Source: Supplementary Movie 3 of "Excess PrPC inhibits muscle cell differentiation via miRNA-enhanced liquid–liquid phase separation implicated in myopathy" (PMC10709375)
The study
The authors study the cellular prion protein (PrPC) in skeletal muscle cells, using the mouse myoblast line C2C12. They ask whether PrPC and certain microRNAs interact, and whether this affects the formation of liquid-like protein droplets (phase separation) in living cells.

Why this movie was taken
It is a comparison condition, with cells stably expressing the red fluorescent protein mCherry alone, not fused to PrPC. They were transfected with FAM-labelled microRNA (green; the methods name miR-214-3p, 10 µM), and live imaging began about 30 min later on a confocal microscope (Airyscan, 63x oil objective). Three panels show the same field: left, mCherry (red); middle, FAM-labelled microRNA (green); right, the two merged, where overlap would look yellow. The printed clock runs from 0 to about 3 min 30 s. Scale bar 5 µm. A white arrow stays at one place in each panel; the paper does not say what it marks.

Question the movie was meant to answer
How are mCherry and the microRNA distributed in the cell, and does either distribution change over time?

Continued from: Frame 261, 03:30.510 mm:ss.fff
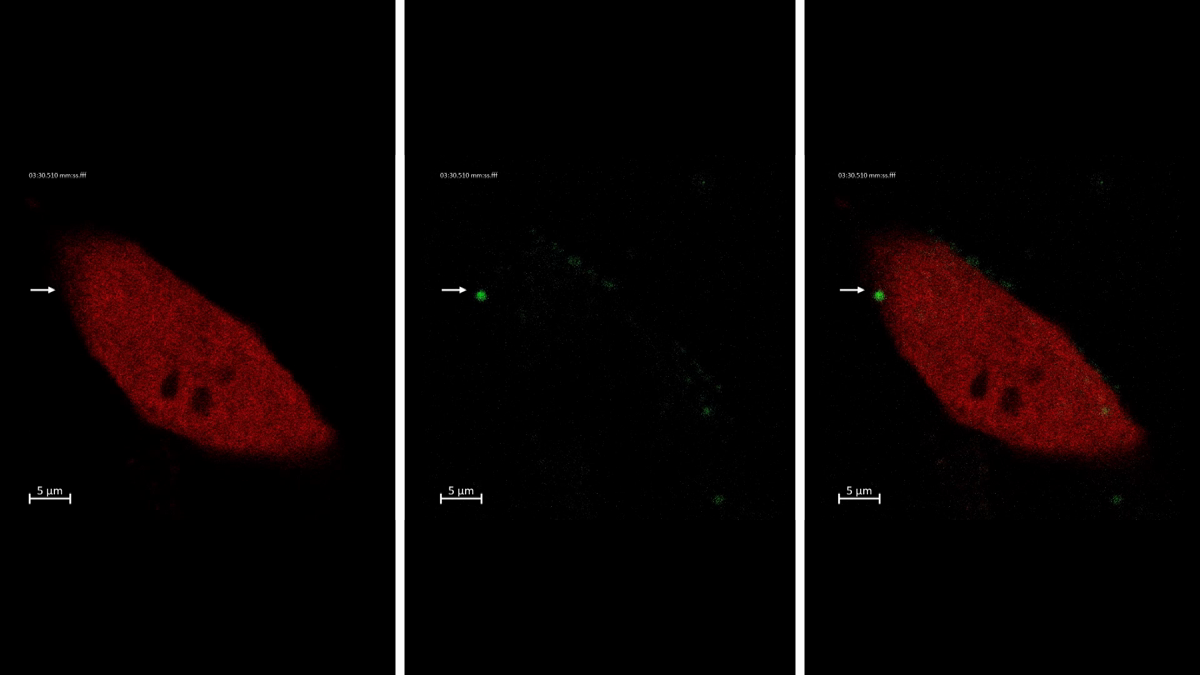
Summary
The C2C12 myoblast keeps mCherry dissolved, while the microRNA stays in discrete complexes, mostly at or outside the cell edge. Free mCherry is small enough to mix through the cytosol within seconds and to pass nuclear pores; here it fills the cell almost evenly from 0 to 3:30, apart from a few persistent depleted areas, possibly nucleoli, though the deepest could be a vacuole. Its level falls smoothly by about a fifth, probably from bleaching.

FAM-microRNA clusters remain in place along one long edge, probably attached to the membrane or matrix, but those nearest the tip steadily lose more than half their signal. The arrowed complex steps about 1 µm, partly inward and partly along the margin, between about 32 and 36 s. It slides farther, then swings back about 2 µm by 1:21, and afterwards shifts by less than about 0.7 µm at a time. Its reversals fit a surface tether, though a peripheral endosome is possible. Complexes away from the cell are freer: one wanders about 7 µm by 2:38, and others come and go between 2:05 and 3:22, probably crossing the focal plane. Neither droplet formation nor spread of FAM through the cytosol is visible.

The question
MCherry is diffuse throughout the cell and does not redistribute detectably. The microRNA is punctate, mainly peripheral or extracellular; individual complexes move and the edge clusters fade, but the overall pattern persists. The frames at 0, 52 s, 1:45, 2:41 and 3:30 all show this. Overlap occurs at the arrowed complex, at a patch and, from 36 s to about 2:58, at a small speck over the cell, each without appreciable mCherry enrichment, so it is probably superposition. In the paper's PrPC-mCherry cell (Supplementary Movie 4), by contrast, a droplet several times brighter than the cytosol coincides with FAM.

The movie answers the distribution question clearly for this cell and period. It only partly tests whether mCherry can condense with microRNA. In lipid transfection generally, RNA reaches the cytosol inefficiently, in discrete release events that suddenly raise the diffuse signal (PMC9968291); here the faint FAM haze over the cell only declines. One cell in one optical plane cannot settle that, and comparison with PrPC needs cells with matched RNA delivery.

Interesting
First, microRNA clusters occupy one long edge while most of the opposite edge is bare. The cell may have a sticky membrane or matrix domain there, or complexes may have settled unevenly. The asymmetry is clear here; its cause is a guess. Z-stacks of many cells, with membrane and heparan sulfate labels and heparinase treatment, would test this.

Second, the clusters nearest the tip fade steadily from the start, by 56% overall, while the arrowed complex keeps its signal. Uniform bleaching cannot explain the difference, although densely packed dye can hide bleaching by losing self-quenching. Slow focus drift, RNA loss, or uptake into acidifying endosomes, where FAM dims (PMC2823659), are alternatives. I slightly favour focus plus bleaching, because the clusters stay on the outside of the mCherry edge. A pH-insensitive dye on the same RNA, with z-stacks, would separate these.

Third, the arrowed complex makes a micrometre-scale excursion and returns. I moderately favour a surface tether over motor transport, since it ends on the outer fringe of the cell. Quenching extracellular FAM, labelling endosomes and depolymerising microtubules or actin would separate them.

Fourth, the cell margin is active near the arrow: the tip draws out a point from about 40 s to 1:21, shows a brighter fold from about 2:01 to 2:33, then rounds off by up to about 1 µm. A separate small mCherry body appears about 5 µm beyond it from 3:18. Ruffling and a thin process entering focus would explain these, but a shed fragment is possible for the last. Time-lapse z-stacks with a membrane dye would show whether it is connected.

